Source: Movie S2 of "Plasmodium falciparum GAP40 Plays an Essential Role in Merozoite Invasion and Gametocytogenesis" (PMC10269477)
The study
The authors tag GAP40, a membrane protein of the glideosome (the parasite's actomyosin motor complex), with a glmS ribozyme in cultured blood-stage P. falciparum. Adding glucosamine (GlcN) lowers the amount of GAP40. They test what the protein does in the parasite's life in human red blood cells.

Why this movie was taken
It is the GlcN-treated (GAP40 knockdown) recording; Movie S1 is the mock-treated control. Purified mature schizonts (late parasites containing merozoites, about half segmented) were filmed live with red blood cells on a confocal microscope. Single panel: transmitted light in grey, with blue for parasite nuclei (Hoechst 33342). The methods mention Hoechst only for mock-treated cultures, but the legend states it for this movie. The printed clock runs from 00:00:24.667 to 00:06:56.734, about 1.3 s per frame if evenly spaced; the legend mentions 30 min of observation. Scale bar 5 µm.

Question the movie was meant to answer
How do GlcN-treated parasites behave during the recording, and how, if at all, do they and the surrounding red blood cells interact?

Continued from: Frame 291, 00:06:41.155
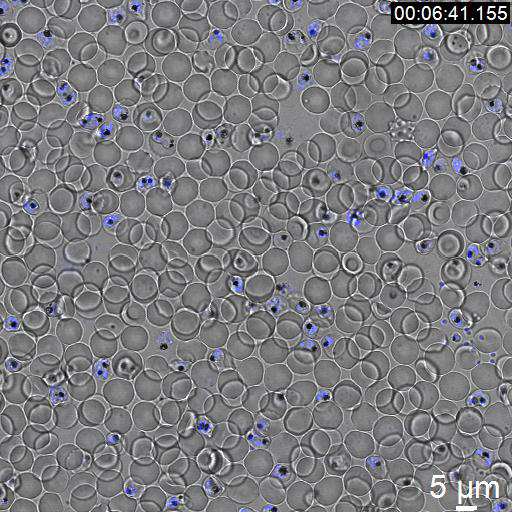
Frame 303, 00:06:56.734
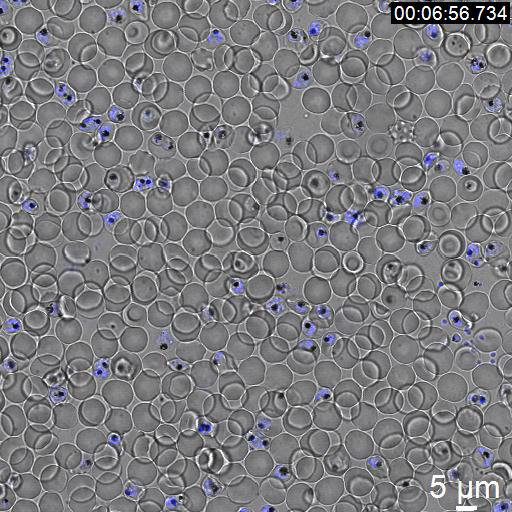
The merozoites from the observed release, now out for about six and a quarter minutes, end the recording without visibly denting or entering a red cell. The Hoechst-positive bodies lie fixed on the floor, one of them still beneath the flattened red cell, and the refractile bodies over the faint red cell beyond the pigment are still there.

The pigmented neighbour of the exposed-looking cluster regains nuclear signal by 6:56, supporting tilting or focus rather than release. The cluster itself remains packed around its pigment, and no second schizont visibly ruptures.

Under GlcN, then, at least one parasite here segmented and dispersed its daughters, and a few of them attached to red cells, one for over a minute, but no deformation or invasion followed. That places the failure after first contact and before strong deformation, where motor-driven entry and early ligand binding both act. One release, few early contacts, a single focal plane and unknown residual GAP40 cannot establish which. Most schizonts staying enclosed may reflect immaturity; attributing either outcome to GAP40 requires the mock-treated control and counts of releases and contacts.

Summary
Late *P. falciparum* schizonts package their nuclei into merozoites around haemozoin. Proteases then open the vacuole and host membranes, and freed merozoites must attach to and enter new red cells using the glideosome motor, which GAP40 helps anchor. Most parasites here kept their Hoechst-labelled nuclei enclosed throughout. One rosette with no visible host outline, already lobed at 0:24, shed a first merozoite by 0:40 and opened into separate bodies by 0:43-0:47, so this parasite had segmented and lost its host. Its merozoites spread over 10-11 µm by 0:57 and about 15 µm by 1:45. They did not swim: one by one the labelled bodies settled on the chamber floor and stopped moving, most by about 3:00. A few attached to red cells first. One rested on a rim from 1:09 to 1:17, one stayed on the same cell's rim from 1:48 to about 3:03, and merozoite-sized bodies stayed over another cell from 2:27 to the end. None of these cells dented, spiked or was entered. The nucleus seen within a red cell's outline from about 4:10 had settled at 2:40, and the cell rolled flat over it. Infected cells that changed shape or nuclear signal were mostly rolling, settling or changing focus.

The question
The movie answers this partly. Most GlcN-treated schizonts that can be followed stayed intact, but one clearly released separate merozoites (0:36 to 0:47). Some attached to red cells, for seconds (1:09) or over a minute (1:48 to 3:03), but none visibly deformed or entered one. In the mock-treated movie, merozoites reach neighbouring red cells from about 0:55, and two of these cells distort and spike between about 2:22 and 2:45 on its clock, so such responses are visible with this kind of imaging. Segmentation, dispersal and first attachment therefore remained possible, and the missing steps are deformation and entry. This fits a motor defect, because blocking actin with cytochalasin D also abolishes most strong deformation (PMC4344246), but it does not prove one: there is one observed release, few early contacts, one focal plane, unknown residual GAP40 and under seven minutes on the clock, and the mock-treated field is more crowded.

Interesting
An exposed-looking cluster of nuclei stayed packed around its pigment from 0:24 to 6:56. It could be a stalled egress, merozoites still joined to the residual body, a remnant stuck to the floor, or a collapsed host cell. I am confident that it persisted, but not of the cause. Membrane and inner-membrane-complex markers with electron microscopy would separate these.

The released merozoites opened out within a few seconds, then sank and stuck. Stored tension may drive the first phase, and gravity, diffusion and adhesion to the floor the second. I am confident that they stopped, less so of why. Settling removes merozoites from the pool that can meet red cells, so a sparse field alone would lower invasion. Three-dimensional tracking at matched red-cell density, with and without GlcN, would test this.

One merozoite stayed bound to a red cell for about 75 seconds without denting it. The block may therefore lie between first attachment and strong deformation. Confidence is low to moderate: heparin, which blocks early ligand binding, also leaves merozoites attached without deformation (PMC4344246), and this contact began a minute after release. Counting early contacts, attachment, deformation and entry with and without GlcN, including an untagged GlcN control and cytochalasin D, would locate the step.

